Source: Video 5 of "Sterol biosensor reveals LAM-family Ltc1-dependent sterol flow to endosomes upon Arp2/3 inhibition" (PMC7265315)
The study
The authors express D4H, a genetically encoded probe that binds sterol-rich membranes, in living Schizosaccharomyces pombe and follow where it goes when actin assembly is perturbed.

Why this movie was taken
To compare the sterol probe with a marker of internal membranes in cells treated with CK-666, an Arp2/3 inhibitor. Spinning-disk confocal time-lapse of a rod-shaped cell, with parts of neighbours at the edges. Magenta is presumably mCherry-D4H. Green is presumably GFP-Syb1, a synaptobrevin-like v-SNARE found on vesicles and endosomal compartments (or Sec72-GFP, a late Golgi/early endosome marker). Single merged panel. The printed clock runs from 00:01 to 00:28 min:sec over 28 frames, about 1 s apart; the caption gives 10-fold speed-up. No scale bar is apparent; the time since drug addition is not stated.

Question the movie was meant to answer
How do the positions and movements of the two signals compare over time?

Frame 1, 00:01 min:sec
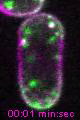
The fission yeast cell keeps ergosterol concentrated in its plasma membrane, and D4H, made in the cytosol, reports sterol exposed on cytosol-facing leaflets. In untreated, growing cells, D4H is known to favour the growing poles. Formin-built actin cables and the myosin V Myo52 are needed to concentrate the v-SNARE Syb1 at sites of secretion (shown at the division site, PMC4833314), while Arp2/3 nucleates the branched actin of endocytic patches. Syb1 rides secretory vesicles, enters the plasma membrane on fusion and is retrieved by endocytosis. CK-666 blocks Arp2/3 and so should stall retrieval while leaving cables and exocytosis possible. The movie asks whether sterol then resides on Syb1-type compartments and moves with them.

D4H still outlines the whole cell, sides and ends alike, so the drug has not emptied the plasma membrane of accessible sterol. What looks drug-altered is inside: two bright compartments toward one end carry both signals, one of them against the side membrane, whereas untreated cells in this study rarely show bright internal D4H. Several other internal bodies, including a prominent one toward the opposite end, show mainly the presumed Syb1, so accessible sterol seems to mark only some of these membranes. Syb1 is densest at that opposite pole, follows the curved ends and is scarce along the mid-sides, which fits a SNARE reaching the plasma membrane better than the Golgi marker Sec72. Overlap in one frame cannot separate a shared compartment from close neighbours; joint movement would be stronger evidence.

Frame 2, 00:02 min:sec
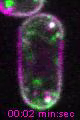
Compartments carrying both D4H and Syb1 change within a second, and the two signals come and go together. The body against the side membrane has mostly left the focal plane, leaving only a pale trace of both signals, while another bright in both has appeared just inside the Syb1-rich pole. This supports sterol and Syb1 sharing a membrane more than chance proximity does. The new arrival is probably a different compartment moving into focus. If it were the lost one, it would have covered roughly 6 µm in a second (assuming a 4 µm cell width), about five times the 1.2 µm/s reported for Myo52 cargo on cables (PMC3386988).

Its D4H lies slightly toward the cell interior relative to Syb1, which may mean subdomains, two adjoining bodies, or movement between the two channel exposures. The third double-positive body, near the other end, has barely moved, so it may be tethered or confined. The prominent Syb1-only body has shifted about 0.5 µm and dimmed without gaining D4H, while sterol along the cell sides persists.

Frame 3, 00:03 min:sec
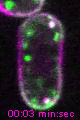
The cell now shows two kinds of Syb1 compartment behaving differently: those rich in accessible sterol stay put, while those with little D4H shift in and out of view within a second. The double-positive body near the end touching the neighbouring cell has barely moved, and the one at the Syb1-rich pole has shifted only slightly, both signals together, which supports a shared or tethered membrane. Its D4H offset now points sideways as well as inward, while the body near the neighbouring cell shows almost no offset in the same frame, so fixed channel misalignment is unlikely; motion between exposures or a rotating pair of adjoining bodies could explain it. Part of the inward offset may also come from Syb1 in the adjacent polar membrane.

A bright Syb1 body without visible D4H has appeared beside one cell side. It is probably a newcomer to the focal plane, because the earlier prominent Syb1 body persists faintly near its old place. The Syb1-only bodies may be Golgi-derived or endosomal membranes whose cytosolic leaflet exposes too little sterol to bind D4H. Sterol around the plasma membrane and Syb1 at the pole persist.

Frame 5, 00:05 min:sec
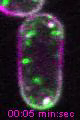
The split between stationary sterol-rich compartments and mobile Syb1-only ones now looks too strict. The bright Syb1-only body beside one flank has stayed in view throughout, drifting only slightly toward the Syb1-rich pole and still without clear D4H. Meanwhile, Syb1 has returned beside the same flank nearer the neighbouring cell, where the double-positive body stood at 1 s. It gained D4H for about a second and then showed Syb1 alone, as a pale, D4H-containing end appeared on an elongated Syb1 body just above. The 1 s compartment probably dipped out of focus and came back. Its sterol-bearing part may then have moved about 0.9 µm, plausible for myosin V on cables, or separate membranes may have crossed the focal plane; sterol loss from one membrane is harder to support at this speed.

The two large double-positive bodies remain near the ends. At the Syb1-rich pole the signals now overlap more fully, favouring a shared membrane or closely apposed bodies. Other Syb1 membranes change outline within a second, probably tubules turning or clusters regrouping. The prominent Syb1-only body, about 2.5 µm from the Syb1-rich pole, never left: it was faint at 3 s and has brightened again in nearly the same place, so it had drifted out of focus.

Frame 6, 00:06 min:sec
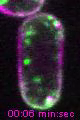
The sterol-rich compartment near the neighbouring cell has probably moved in a second toward the adjacent membrane, D4H by about 0.7 µm and Syb1 by about 0.5 µm. That weakens the earlier idea that it is firmly tethered. Joint displacement favours linked membranes, but the signals, nearly superimposed before, now sit side by side, with D4H nearer the flank. The Syb1-only body just behind has left view and could have supplied some of this Syb1.

At the Syb1-rich pole, D4H again sits on the interior side of Syb1. Because the two offsets point in different directions, one fixed channel shift cannot explain both; subdomains, adjoining bodies or movement between exposures can. The pale D4H-containing end on the elongated Syb1 body has gone, so that association was brief or passed out of focus. The Syb1 body beside the flank and the one nearer the Syb1-rich pole persist without clear D4H, and side-membrane sterol is unchanged.

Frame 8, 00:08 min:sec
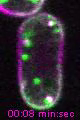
Sterol-bearing membrane is changing position among Syb1 compartments within a second. Along one flank, a pale D4H-containing edge first appeared on the Syb1 body nearer the neighbouring cell, then D4H lay on the next body toward mid-cell, the same place where a double-positive body stood at 1 and 4 s. A single carrier moving about 0.6 µm (assuming normal cell width) could explain this, as could separate membranes crossing focus. Its reappearance here suggests the earlier association was recurrent rather than simply brief.

Near the neighbouring cell, the double-positive body lost most of its D4H for about a second while its Syb1 stayed bright. A pair bright in both then appeared slightly deeper in the cell, D4H now on the interior side. One uniform membrane leaving focus would dim both signals together, so unequal domains or two adjoining compartments fit better.

The flank's Syb1-only body reversed its drift, moving about 0.6 µm away from the Syb1-rich pole, which argues against steady one-way transport. At that pole, D4H and Syb1 remain paired though offset, favouring a lasting association.

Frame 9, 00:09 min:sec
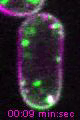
D4H and Syb1 can part company within a second near one end of this cell yet come together at the other, so their association looks changeable. Near the neighbouring cell, the double-positive body has stretched into a side-by-side pair, with D4H on the interior side and Syb1 nearer the flank, about 0.3 µm apart. The small Syb1 body just behind has gone from its place and may have moved up to join it; a tubule with unequal domains or two touching compartments would also fit.

Along the opposite flank, the body that had carried D4H is replaced within 0.3 µm by a compact Syb1-only one, while the Syb1-only body behind it has faded to a trace. Most simply, the first body stayed as its sterol-bearing partner left, and the second lost focus. Alternatively, the second ran about 1.4 µm toward the neighbouring cell, close to the 1.2 µm/s reported for Myo52 cargo (PMC3386988).

At the Syb1-rich pole the signals now largely coincide, so the earlier offset there is not a stable arrangement. A small body carrying both has appeared beside the other flank, probably from another plane.

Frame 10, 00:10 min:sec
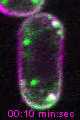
The sterol-rich membrane near the neighbouring cell has rejoined its Syb1 partner, so the separation a second ago was probably not a lasting split. D4H has moved about 0.4 µm toward the flank and tip, while Syb1 has hardly shifted, and the two now largely overlap in a compact body. Linked domains of one compartment turning or contracting, or two tethered compartments, fit this; movement between the two channel exposures remains possible.

At the Syb1-rich pole the reverse happened: D4H now lies toward the flank and away from the tip, with a Syb1-rich lobe on the side facing the pole. Both pairs therefore rearrange locally without dispersing.

The small body carrying both signals at mid-flank has vanished; leaving focus is simpler than fusion, since no matching patch appears on the membrane. The Syb1-only body nearer the Syb1-rich pole has moved about 0.4 µm and stays without clear D4H, as does the one beside the flank. Persistent Syb1 compartments thus still differ in accessible sterol.

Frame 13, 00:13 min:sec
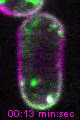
The cell no longer shows its two sterol-rich compartments behaving alike. Near the neighbouring cell, the double-positive body loses most of its D4H within a second while Syb1 stays bright. Its Syb1 then lies about 0.4 µm deeper (assuming normal cell width) and dims, with D4H briefly on the flank side. This order suits two adjoining membranes, or unequal domains, leaving focus in turn better than one uniform vesicle; fusion is not supported, as no lasting patch appears on the membrane. By contrast, a cortical Syb1 patch beside that tip has held its place since the first frame, perhaps a stalled endocytic site or docked membrane.

At the Syb1-rich pole, the signals remain paired and again largely overlap, D4H having moved about 0.4 µm, away from the flank and toward the tip.

The flank's Syb1-only body stretches and fades, probably leaving focus, while the one nearer the Syb1-rich pole stays nearly in place without clear D4H. Conversely, a D4H spot poor in Syb1 lies at mid-flank on the opposite side at 12 s, where a double-positive body stood at 9 s. By 13 s only a weaker D4H swelling remains, about 0.7 µm nearer the Syb1-rich pole. It may be a sterol-bearing invagination or a compartment poor in Syb1.

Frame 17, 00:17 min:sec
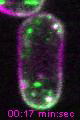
The Syb1-only body nearer the Syb1-rich pole now has a sterol-bearing neighbour, although the body itself still shows no clear D4H. A small D4H spot, poor in Syb1, stays beside it from about 13 to 16 s while the body drifts some 0.3 µm toward the cell axis (assuming normal width). The two never merge, and at 17 s the spot is fainter and farther away, about 0.9 µm. Loose tethering between separate compartments fits better than one mixed membrane, though unequal domains remain possible.

Near the neighbouring cell, D4H returns first at the cortex, then a body bright in both signals sits slightly deeper. If this is the earlier compartment, it had left focus rather than fused.

Beside the flank, a pale double-positive body enlarges and becomes D4H-dominated, probably through arrival of a sterol-rich compartment or membrane infolding; delivery to the plasma membrane is unproven. At the Syb1-rich pole, the pair separates partly at 14 s, then overlaps again, supporting a durable association.

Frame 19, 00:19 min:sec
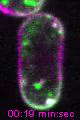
The Syb1 body nearer the Syb1-rich pole and its D4H-bearing neighbour come back into contact, so the parting reported at 17 s was temporary. The D4H spot brightens and comes closer at 18 s, and lies against the body at 19 s as the body rounds up. They still do not mix, which supports tethered compartments or unequal domains of one membrane.

Beside the flank, the D4H-dominated body disappears within a second, leaving a pale cortical patch of both signals. Loss from focus is simplest; fusion or a retracting infolding is possible, but no sterol spreads visibly along the membrane.

At the Syb1-rich pole, the pair moves about 0.3 µm toward the cortex (assuming normal width). Syb1 first extends poleward of D4H, then both fill a broader body against the membrane, perhaps docked or clustered there; fusion is not shown.

Near the neighbouring cell, the double-positive body becomes relatively Syb1-poor while an adjacent cortical Syb1 body briefly gains D4H. Exchange of membrane or shifting focus could explain this.

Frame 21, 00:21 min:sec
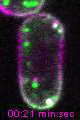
Sterol-rich and Syb1-rich membranes keep turning about each other while staying in contact, which strengthens the case for tethering. Beside the Syb1 body nearer the Syb1-rich pole, the D4H spot swings about 0.5 µm around its partner (assuming normal width), from obliquely beside it to its mid-cell side, while the Syb1 body shifts only about 0.2 µm. They remain unmixed, so adjoining compartments or a turning, unequally partitioned membrane both fit.

At the Syb1-rich pole, the broad double-positive body becomes compact and round, with a separate Syb1 body lying along the cortex on its flank side. The earlier broadening was therefore probably transient crowding rather than the start of fusion.

Near the neighbouring cell, the double-positive body regains Syb1, so its Syb1-poor state was brief. Along the opposite flank, a Syb1 body appears with D4H on its cortical side, then shows Syb1 alone a second later; departure of a sterol-bearing neighbour or loss from focus is likelier than sterol removal.

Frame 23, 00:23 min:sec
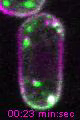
Sterol-rich membrane is probably extending or leaving from the double-positive body near the neighbouring cell. D4H poor in Syb1 projects from its interior side at 22 s, then at 23 s forms a spot about 0.8 µm away (assuming normal width), still joined to it by diffuse D4H. A tubule or budding carrier fits, but a separate compartment entering focus cannot be excluded.

Elsewhere the two membranes draw closer. Nearer the Syb1-rich pole, D4H overlaps the edge of its Syb1 partner at 22 s, with centres only about 0.2 µm apart, then lies on the near-flank side as that body elongates. This continued turning with partial overlap favours unequal domains a little more than before. Beside the same flank, D4H appears next to a dimming Syb1 body, which then returns bright with a pale, sterol-bearing end, so sterol association recurs there too.

At the Syb1-rich pole, the round body moves about 0.3 µm toward the flank, toward the place of the cortical Syb1 body, perhaps clustering with it. Both signals travel together, and Syb1 now lines its poleward side.

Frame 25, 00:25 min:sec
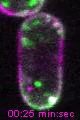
Near the Syb1-rich pole, sterol-rich membrane comes clear of its Syb1 partner, so unequal domains of one membrane, which I slightly favoured at 23 s, now look less likely than separate compartments that meet and part. At 24 s a D4H spot carrying some Syb1 sits obliquely beside the Syb1 body. By 25 s a D4H spot with almost no Syb1 lies about 0.9 µm away on its poleward, flank side (assuming normal width), while the Syb1 body shifts only about 0.3 µm and rounds up. Faint D4H lingers near the 24 s position, about 1 µm from the new spot, so the later spot may be a second carrier rather than the first one moved.

Near the neighbouring cell, the D4H projection has gone by 24 s and the double-positive body dims. D4H rises at the tip cortex beside the Syb1 patch that has held its place since the first frame. No carrier can be traced to it, so retraction or loss from focus remains as likely as release. The pair at the Syb1-rich pole stays together, confirming that association's durability.

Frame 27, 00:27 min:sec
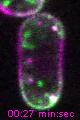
The cell keeps its sterol-rich compartments mobile and mostly apart from its Syb1-only ones. Near the neighbouring cell, the dimmed double-positive body becomes compact and bright in D4H again and moves inward, then toward mid-cell, about 0.3 µm per second (assuming normal width). D4H and Syb1 travel together, while a cortical Syb1 patch beside them stays where it was. The compartment had therefore more likely left focus than released its membrane, as I allowed at 25 s; endocytic origin is not shown.

Near the Syb1-rich pole, the Syb1 body moves only about 0.3 µm, and the D4H-rich spot seen on its poleward side at 25 s vanishes. Pale double-positive membrane lies at the near flank, then slightly deeper, within about 0.6 µm of where the D4H-bearing partner stood at 24 s. That partner has probably persisted there about 1 µm from the Syb1 body, which further weakens the idea of one unequally partitioned membrane. A separate Syb1-poor D4H spot appears beside the flank at mid-cell.

Along that flank, nearer the neighbouring cell, one Syb1-only body moves about 0.5 µm toward another, and Syb1 now bridges them, suggesting tethering or a connecting tubule. The polar pair persists.

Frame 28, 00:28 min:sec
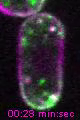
Sterol-rich and Syb1-rich membranes again lie side by side at the Syb1-rich pole rather than fully mixed. A broad Syb1 mass now fills the cortex on the poleward side of the body, while D4H with some Syb1 stays on its flank side. The Syb1 mass probably came into focus or unfolded from the cluster, so this pair looks more like adjoining compartments than one uniform membrane. Near the neighbouring cell, the double-positive body moves on by about 0.25 µm (assuming normal width). Its two signals still overlap for the most part, with D4H slightly ahead inward and paler Syb1 on the flank side.

Along the opposite flank, one Syb1 body with a pale, sterol-bearing edge replaces the bridged pair, lying between their former places. Because it is no brighter, loss of one from focus is as likely as merging. The Syb1-poor D4H spot there vanishes, while the Syb1 body nearer the Syb1-rich pole moves away from the remaining D4H spot, now about 1.5 µm apart.

Over 28 s, then, sterol and Syb1 associate repeatedly and sometimes travel together, but many Syb1 membranes carry little accessible sterol.

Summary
Fission yeast concentrates ergosterol in its plasma membrane, and D4H reports sterol exposed on cytosol-facing leaflets. Syb1 (presumed label) cycles between secretory and endosomal membranes and the cell surface. CK-666 should block Arp2/3-dependent endocytic retrieval while sparing formin cables.

Throughout 1–28 s, D4H lined the whole plasma membrane at similar strength on sides and ends, while Syb1 was rich at the curved ends and scarce along the mid-sides. Untreated cells in the study rarely show bright internal D4H, and CK-666 makes internal D4H bodies accumulate over tens of minutes, so the bright internal bodies here are probably a drug effect. Those internal membranes fell into three overlapping classes: double-positive, Syb1-rich with little D4H, and small D4H-rich spots. A double-positive body appeared at the Syb1-rich pole at 2 s, and a pair remained there to 28 s, shifting between overlap and offset. A second, near the neighbouring cell, lost D4H while keeping Syb1 at 7 and 11 s, faded by 13 s and dimmed at 25 s; a similar body returned each time, probably through focus changes. From 13 s a D4H spot accompanied a Syb1 body about 2.5 µm from the Syb1-rich pole, moved around it by 21 s, and D4H lay clear of it by 25 s. A cortical Syb1 patch near the other tip held its place throughout, and another from about 6 s. No fusion with the plasma membrane was demonstrated.

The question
The movie answers partly. The signals overlap incompletely: both line the cell ends, but D4H alone is strong along the mid-sides, and they coincide on only some internal bodies. Co-movement is well supported for two of these. Second-to-second steps of D4H and Syb1 are correlated at the Syb1-rich pole (2–28 s, r about 0.75) and near the neighbouring cell (15–28 s, r about 0.87), with steps averaging about 0.2 µm. Overlap is clear at 13 and 16 s, but side-by-side arrangements at 6 and 9 s near the neighbouring cell, and at 28 s at the pole, suggest adjoining compartments or subdomains. The Syb1-only flank body at 6 s and the pair near the pole at 21–25 s show that association is neither universal nor permanent. One focal plane, 1 s sampling and possible delay between channels limit tracking. Without an untreated two-colour control, the movie cannot assign these movements to CK-666.

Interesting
First, Syb1 is polarised along the plasma membrane while accessible sterol is not: Syb1 at the mid-sides is roughly a quarter to a third of its level at the tips, whereas D4H differs little. Local Syb1 delivery with slow lateral spread could maintain this, especially if retrieval is blocked. I am confident of the pattern, but not the cause. Photobleaching Syb1 at a pole, and imaging before and after CK-666, would test this.

Second, the D4H spot near the Syb1-rich pole repeatedly approaches its Syb1 partner without fully mixing (13–25 s). This could be a membrane contact, perhaps a site of sterol transfer. I have moderate confidence in the association and low confidence in transfer. Fast simultaneous two-channel volumes and correlative electron microscopy could distinguish contact from subdomains; lipid-transfer mutants could test transfer.

Third, cortical Syb1 patches beside the tip near the neighbouring cell stay put while internal bodies move past them. They could be endocytic sites stalled without branched actin, or docked secretory membrane. Confidence in their persistence is high, in their identity low. An endocytic coat marker and drug washout would test it.

The neighbouring cell also contains large Syb1 bodies with little D4H, elongated at 21 s; cell-cycle stage, drug response, probe level or focal plane could explain this.

